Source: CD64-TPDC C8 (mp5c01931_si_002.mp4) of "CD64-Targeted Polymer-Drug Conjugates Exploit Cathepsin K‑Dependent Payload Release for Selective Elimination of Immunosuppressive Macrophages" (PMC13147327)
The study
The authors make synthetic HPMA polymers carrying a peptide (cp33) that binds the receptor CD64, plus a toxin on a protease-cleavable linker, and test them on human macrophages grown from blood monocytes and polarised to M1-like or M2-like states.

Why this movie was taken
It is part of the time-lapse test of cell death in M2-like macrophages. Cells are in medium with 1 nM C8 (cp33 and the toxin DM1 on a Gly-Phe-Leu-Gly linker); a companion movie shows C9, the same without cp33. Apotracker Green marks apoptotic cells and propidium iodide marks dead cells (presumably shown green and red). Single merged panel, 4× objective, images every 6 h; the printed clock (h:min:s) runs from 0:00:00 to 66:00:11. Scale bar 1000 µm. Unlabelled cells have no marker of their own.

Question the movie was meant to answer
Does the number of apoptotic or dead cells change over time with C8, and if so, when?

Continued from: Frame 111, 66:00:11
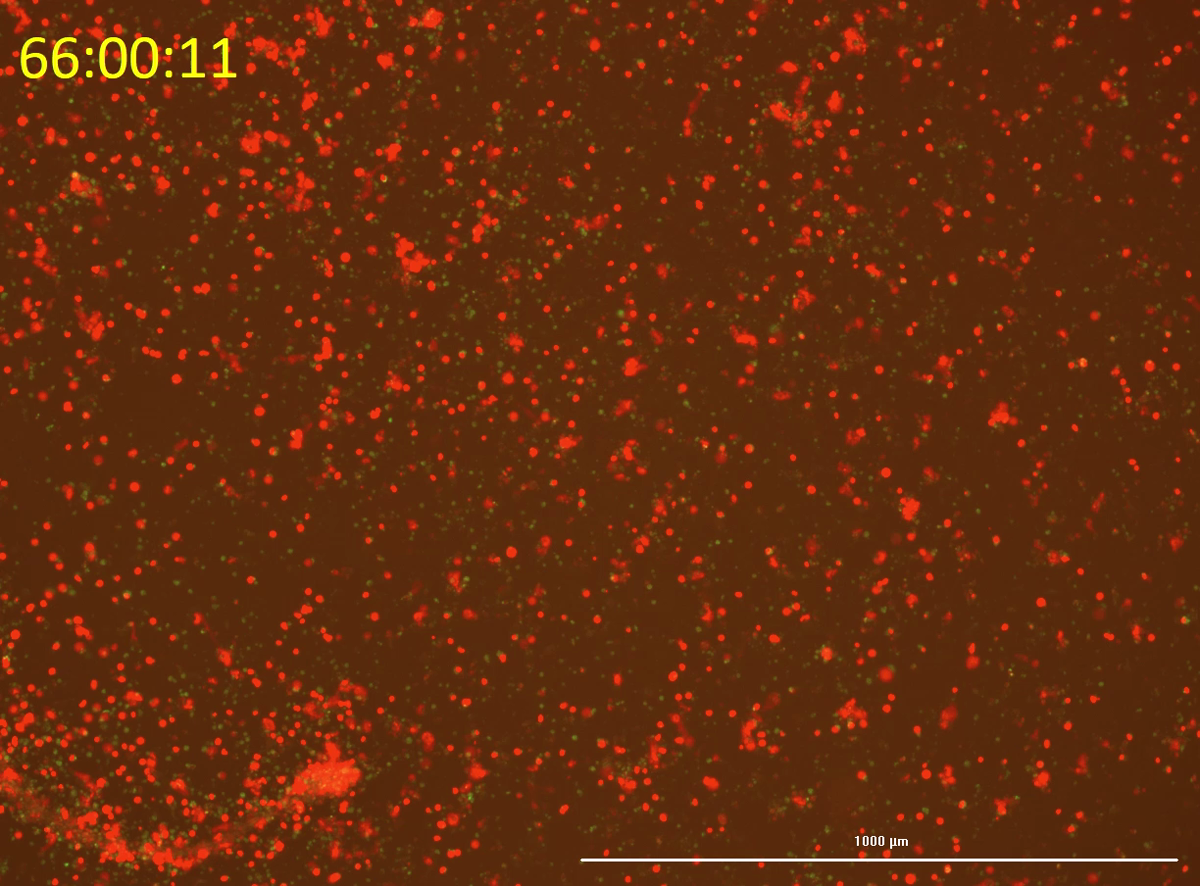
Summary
Macrophages carrying CD64 should bind C8 through cp33, internalise it and free DM1 when lysosomal proteases cut its linker. DM1 would then disrupt microtubules; the movie shows only the deaths, not these steps. At time zero, several dozen cells already hold propidium iodide, probably from culture or handling, and the culture changes little by 6 h. Apotracker then marks granular, cell-sized patches by about 12 h. Membrane failure rises steeply from 18 h, with more than four times the 6 h number of propidium iodide-positive objects by 24 h and about thirteen times by 48 h. Apotracker rises until about 36–42 h, then stops following propidium iodide; its cell-sized groups become fewer while single particles persist. This order suggests apoptosis followed by secondary rupture, with corpses accumulating faster than surviving macrophages clear them. Accumulation slows after 48 h and is flat only from 60 to 66 h, while loose corpses keep shifting. Most susceptible cells have probably died, but survivors are unlabelled.

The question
Yes: apoptotic and dead cells both increase. Apotracker rises by about 12 h, peaks around 42 h, holds nearly level to 54 h and declines slightly by 60 h. Propidium iodide-positive objects rise by about 70% between 6 and 12 h, steeply from 18 to 48 h, by about 6–8% per interval to 60 h, then plateau. The 0, 24, 48 and 66 h frames show this best. The movie answers clearly that membrane-compromised objects increase and roughly when, but only partly answers for apoptotic cells, because Apotracker is fragmented and possibly masked by propidium iodide. It cannot give the dead fraction. In the companion movie, presumably C9, propidium iodide-positive objects stay at about 40–70 throughout, and Apotracker gives only weak, slowly rising granularity. The death wave therefore probably depends on cp33, but this compares one field each, both labels are inferred, and blocking CD64 would be needed to show the receptor's role.

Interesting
1. Deaths are spread over at least 30 h under one shared exposure, without an advancing front. Cells may differ in CD64 level, uptake or protease activity. Earlier CD64-directed protein toxins spared M2 macrophages, reportedly because their endosomal proteases destroyed the toxin (PMC5618314); a protease-cut linker might turn that activity into drug release, which is a guess. The asynchrony is clear; its cause is not. Staining live cells for CD64 before treatment, then tracking each one's time of death with and without a cathepsin inhibitor, would test it.

2. Dead cells gather at the fibre's free end by 6 h, before the main death wave. The surroundings of the fibre, about a tenth of the field, hold roughly a fifth of propidium iodide-positive objects both at the start and at the end, so later crowding there mostly follows the whole culture. Macrophages may collect on foreign material, or corpses may stick, perhaps through released DNA. The early gathering is clear, its cause uncertain. Frequent imaging with a live-cell label, with and without DNase, would separate these.

3. Propidium iodide-positive objects are typically wider at 54–66 h (median about 13 µm) than at 24 h (about 11 µm). Corpses may swell or their chromatin loosen after rupture, or early objects may be nuclear fragments. Confidence is low, since saturation, touching corpses or focus could enlarge them. Higher-magnification tracking of individual nuclei at fixed exposure would test this.

